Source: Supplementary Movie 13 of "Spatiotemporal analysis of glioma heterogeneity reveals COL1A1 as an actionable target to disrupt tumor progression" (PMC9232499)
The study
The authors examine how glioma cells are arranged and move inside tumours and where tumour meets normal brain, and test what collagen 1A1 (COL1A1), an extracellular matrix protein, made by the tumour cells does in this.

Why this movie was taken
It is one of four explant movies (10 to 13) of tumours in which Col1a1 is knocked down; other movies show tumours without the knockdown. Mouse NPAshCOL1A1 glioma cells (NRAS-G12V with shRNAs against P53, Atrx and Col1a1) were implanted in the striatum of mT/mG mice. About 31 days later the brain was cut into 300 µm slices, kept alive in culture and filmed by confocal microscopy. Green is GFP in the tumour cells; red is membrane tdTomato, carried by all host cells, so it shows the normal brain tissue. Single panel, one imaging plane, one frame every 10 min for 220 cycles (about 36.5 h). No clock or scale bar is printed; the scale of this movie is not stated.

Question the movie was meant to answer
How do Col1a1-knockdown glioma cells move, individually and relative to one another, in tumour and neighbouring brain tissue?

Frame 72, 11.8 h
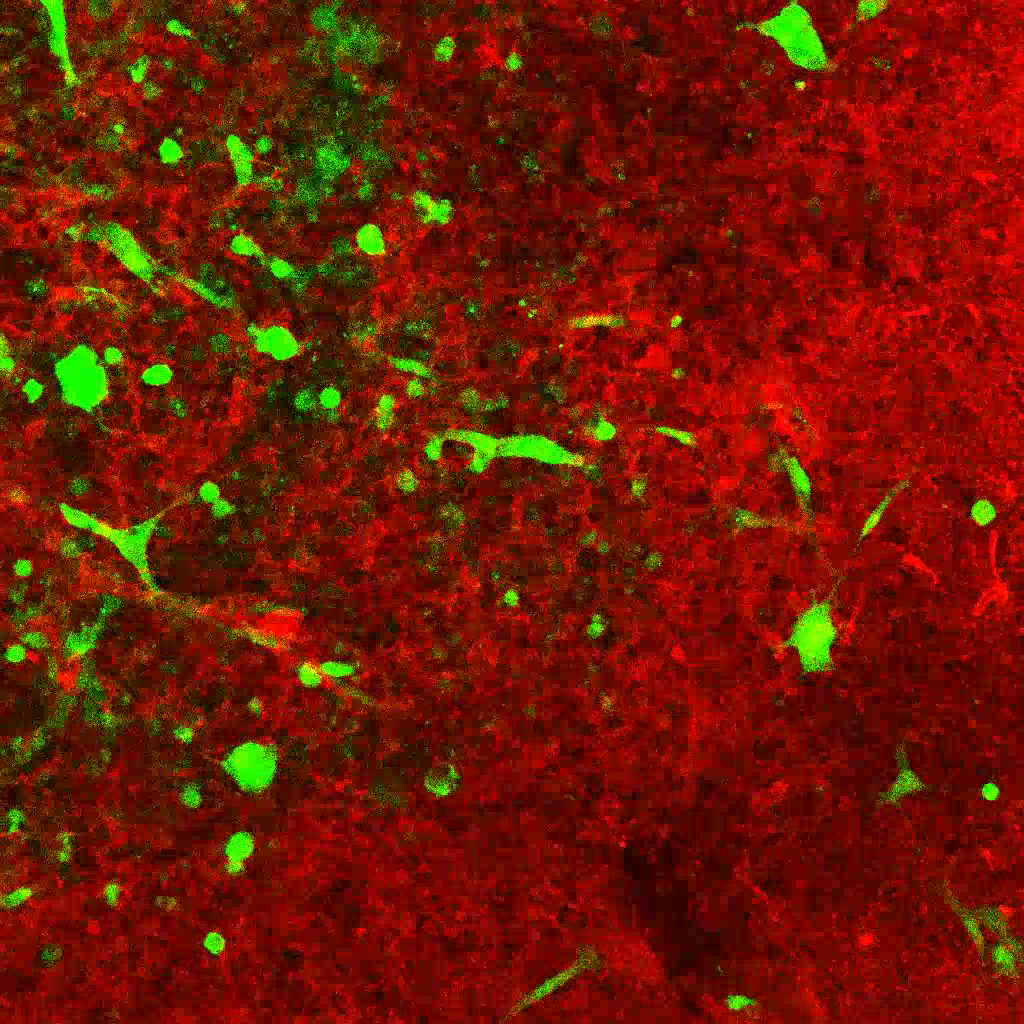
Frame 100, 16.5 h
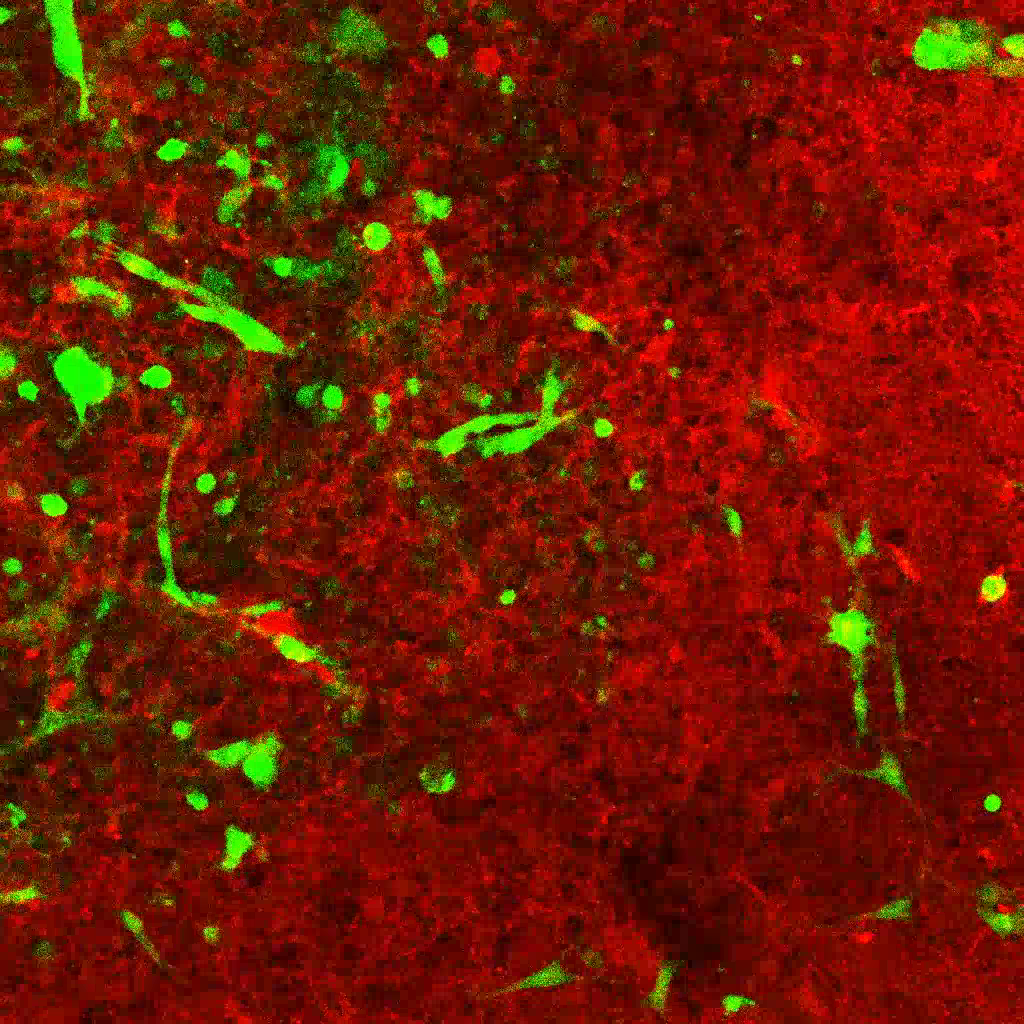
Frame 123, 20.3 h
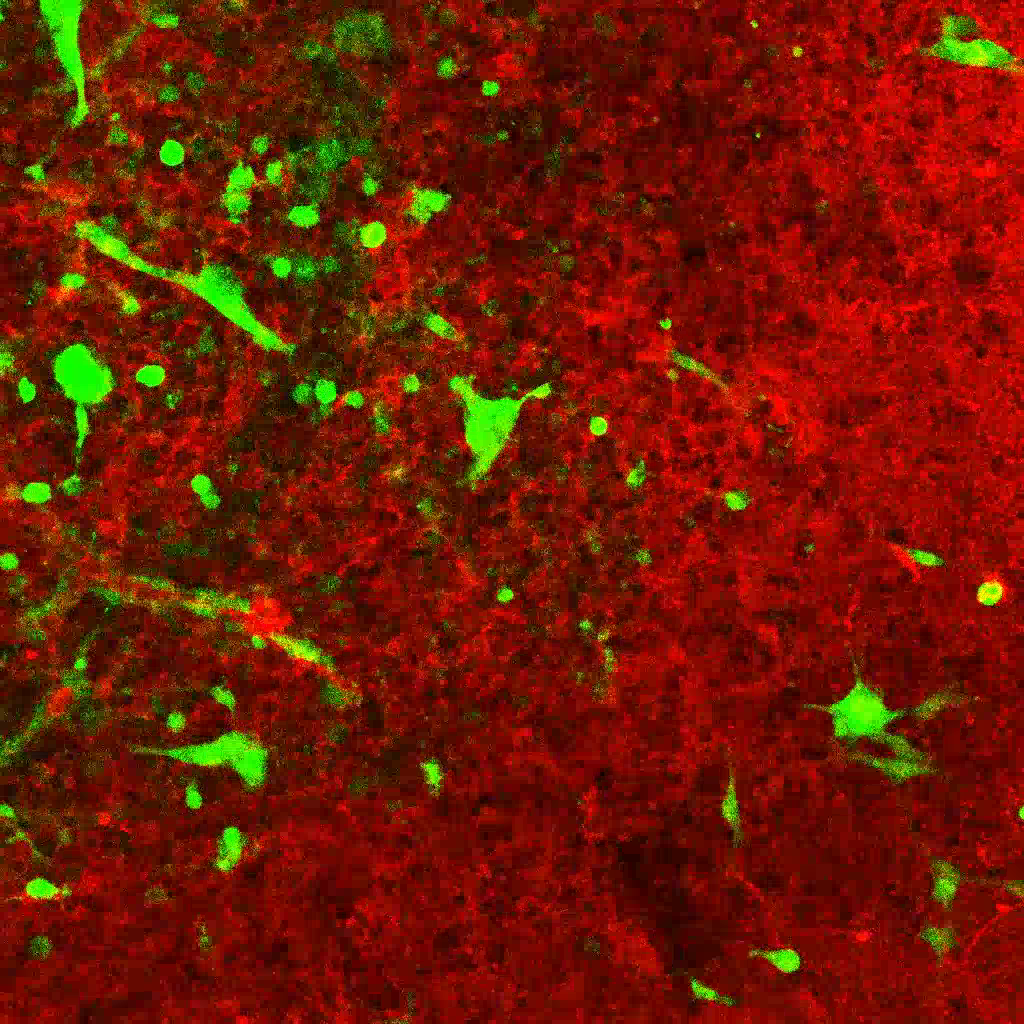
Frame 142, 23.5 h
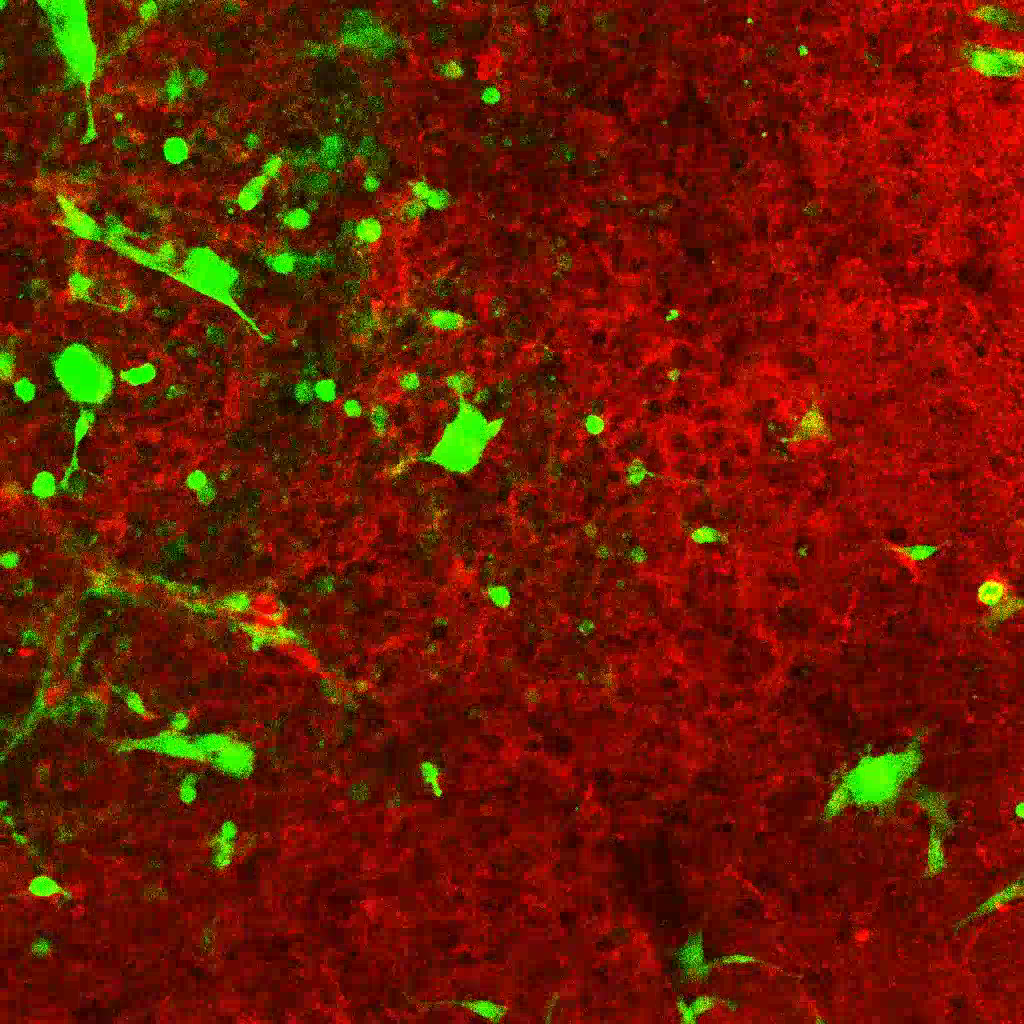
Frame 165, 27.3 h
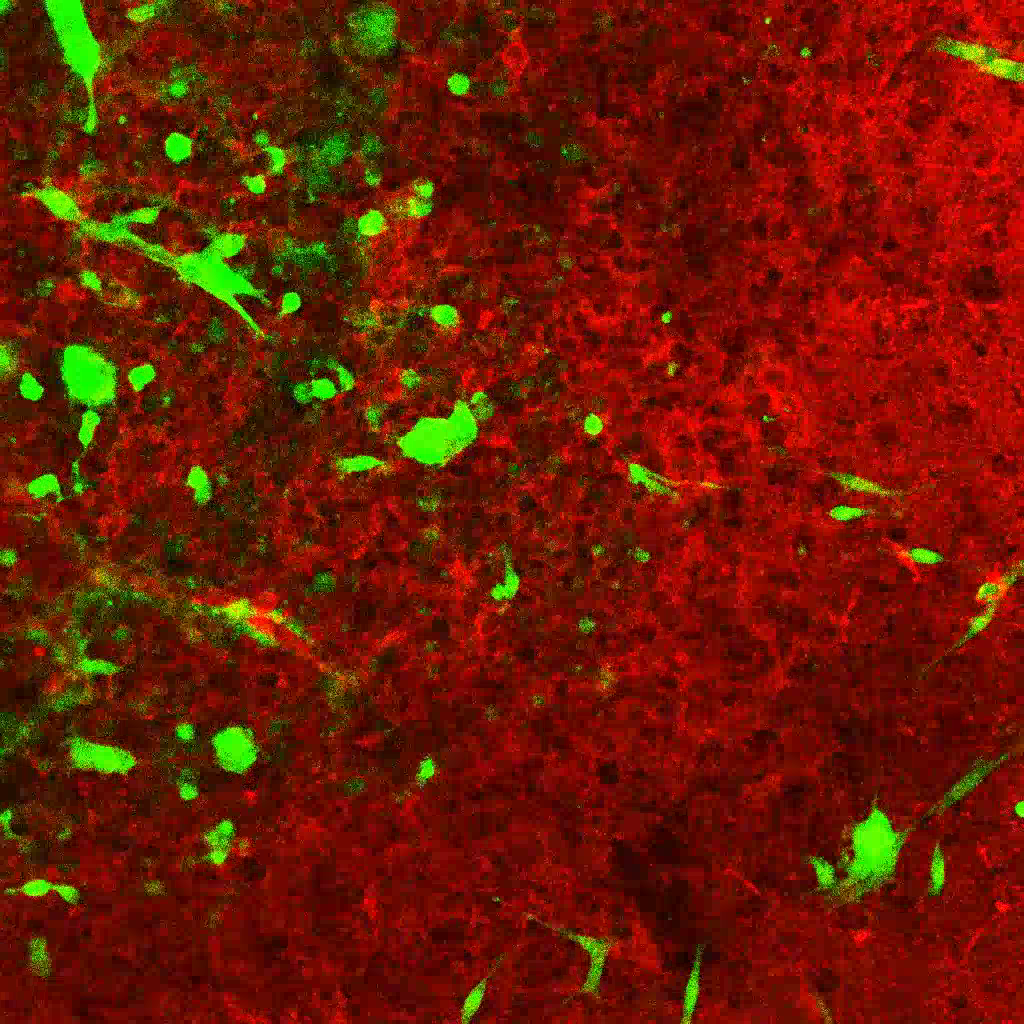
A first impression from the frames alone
A host tdTomato structure shortens and closes into a rim around one glioma cell, holding it for about 10 h before the site opens out. Seen: a round GFP cell reaches a tdTomato-bright strand at about 12.5 h. The strand loses its far limb by about 15 h. The cell is then a GFP body inside a tdTomato rim, almost motionless to 23.8 h, and by 25 h the same site holds an elongated mixed-signal shape. Known: microglia are motile within hours and can wrap or engulf tumour cells, whereas a stable capillary would not normally reshape this fast. Inference: a host cell may be engulfing or nibbling the glioma cell, which persists with GFP intact. A collapsing capillary that traps the cell, or the glioma cell taking up host membrane, would look similar. Wrapping followed by escape would be a direct host-tumour encounter outside the study's stated question.

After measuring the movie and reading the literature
Host strand folds around a roving tumour cell
Once, in one brain-slice movie, a round tumour cell met a thin strand of normal-tissue membrane that had not moved for 12 hours; the strand shortened and became a rim around the cell in the imaged plane, and the cell was still there at the end, so it was not seen to escape.

The decisive tests cannot be run: there is one plane and no host-cell marker or death dye. This is one event, seen in 1 of 6 movies including this one.

What is seen. A thin branched strand of host membrane lies still for 12 h. A spherical GFP cell, first seen at about frames 38-42 as an elongated GFP pair separates, travels to it at 21-29 px/h and touches its tip at frames 75-76. A red crescent appears on the near side; the cell goes on along the strand, overtakes the withdrawing tip and stops at the branch node, and the lower limb shortens. Rim coverage rises from at most 0.11 at contact to 1.0 by frame 105; 111 control detections of round bodies reach 0.36 at most. Drift and bleed-through do not explain this.

The site does not open out. The elongated shape at 25 h is a second, dimmer GFP cell that enters at frame 140. The first core stays within its red rim to the last frame, at least 19 h in all. Its GFP falls by about 30% between frames 143 and 160, as the newcomer arrives; two of six other bodies dim as well, later. Digestion is not shown.

What is untested. The sequence resembles branch-mediated microglial uptake (PMC9674339), so wrapping or engulfment by a host cell is my leading reading, at only 40%. Against it, the branch was static, the cell moved no faster after contact than before, and CD68+ cells are few in these knockdown tumours (Fig. 6). A new strand survey also counts against a special event: 13 of 52 GFP-visited strands in this movie lost their pattern, against 1 of 29 unvisited; in the overlapping tile, 8 of 35 against 1 of 16. That comparison is confounded by GFP overlap and location, but it raises the rival that a tumour cell moving along a capillary or mural remnant disturbs and collapses it (38%).

Repeats. None in five other movies; all 17 other sites passing the rim screen were inspected and none matches. Two of those movies are tiles of the same slice.

In print. The four shCOL1A1 explant figures give tracks and speeds only; this field is in Fig. S30, labelled Movie 10. Microglial engulfment of tumour cells in brain is known (PMC6469801), although zebrafish microglia did not engulf glioma cells (PMC5124743). What is left is one clear example of a known kind of encounter, with an unidentified host partner.

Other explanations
(a) A motile glioma cell runs along a capillary or mural-cell remnant, which collapses around it, leaving it at the node (about 38%). FOR: static, thin, looped strand; similar strands in Movie 11; speed unchanged at contact; 21 of 87 GFP-visited against 2 of 45 unvisited strands lost (confounded). AGAINST: closed rim and shortening of both limbs; the neighbouring strand was touched by a GFP cell and kept its shape.
(b) Axial shift, or a structure above/below the cell (about 15%). AGAINST: stable before contact, change locked to contact. Not excluded with one plane.
(c) Glioma cell takes up host membrane (about 5%). AGAINST: the red stays attached to a strand and the body stops.
(d) Bleed-through, drift or compression (about 2%). AGAINST: no rim before contact, controls <=0.36, drift about 10 px in y over the film.

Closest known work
Nearest, opened in passages: PMC9674339, zebrafish microglia form phagosomes at branch tips (mean about 20 um long) and carry them to the cell body. Same: order of events. Different: apoptotic neurons, dynamic branches retracting at 3.6 um/min; here the tip withdraws at roughly 0.2 um/min and the body moves about 0.4 um/min, target motile, host unidentified. Left as new: one unlabelled-host example with a glioma cell in mouse slice.
PMC5124743 (opened passages): zebrafish microglia contact but do not engulf U87/U251 glioma cells; engulf HT1080. Same: live host-glioma contact.
PMC6469801 (opened passages): microglia phagocytose lung-carcinoma cells in mouse brain, intravital. Same: tumour-cell uptake in brain. Different: tumour, labelled host.
PMC6338872 (search opening only): microglia as effectors of CD47-SIRPa disruption against glioblastoma. PMC10820749, PMC6855094 (search openings only).

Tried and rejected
Escape after 10 h: rejected. Towing by the host: not supported. My earlier statement that strands touched by glioma cells generally keep their shape: withdrawn after the strand survey; only the neighbouring strand is kept as an example. Repeats at the 17 other rim sites: rejected by eye. First strand-tip threshold failed, replaced by a kymograph. First GFP control at fixed positions failed, replaced by tracking. Automated track before about frame 40 may swap cells, not used for speed. Movies 10/11 as independent replicates: rejected.

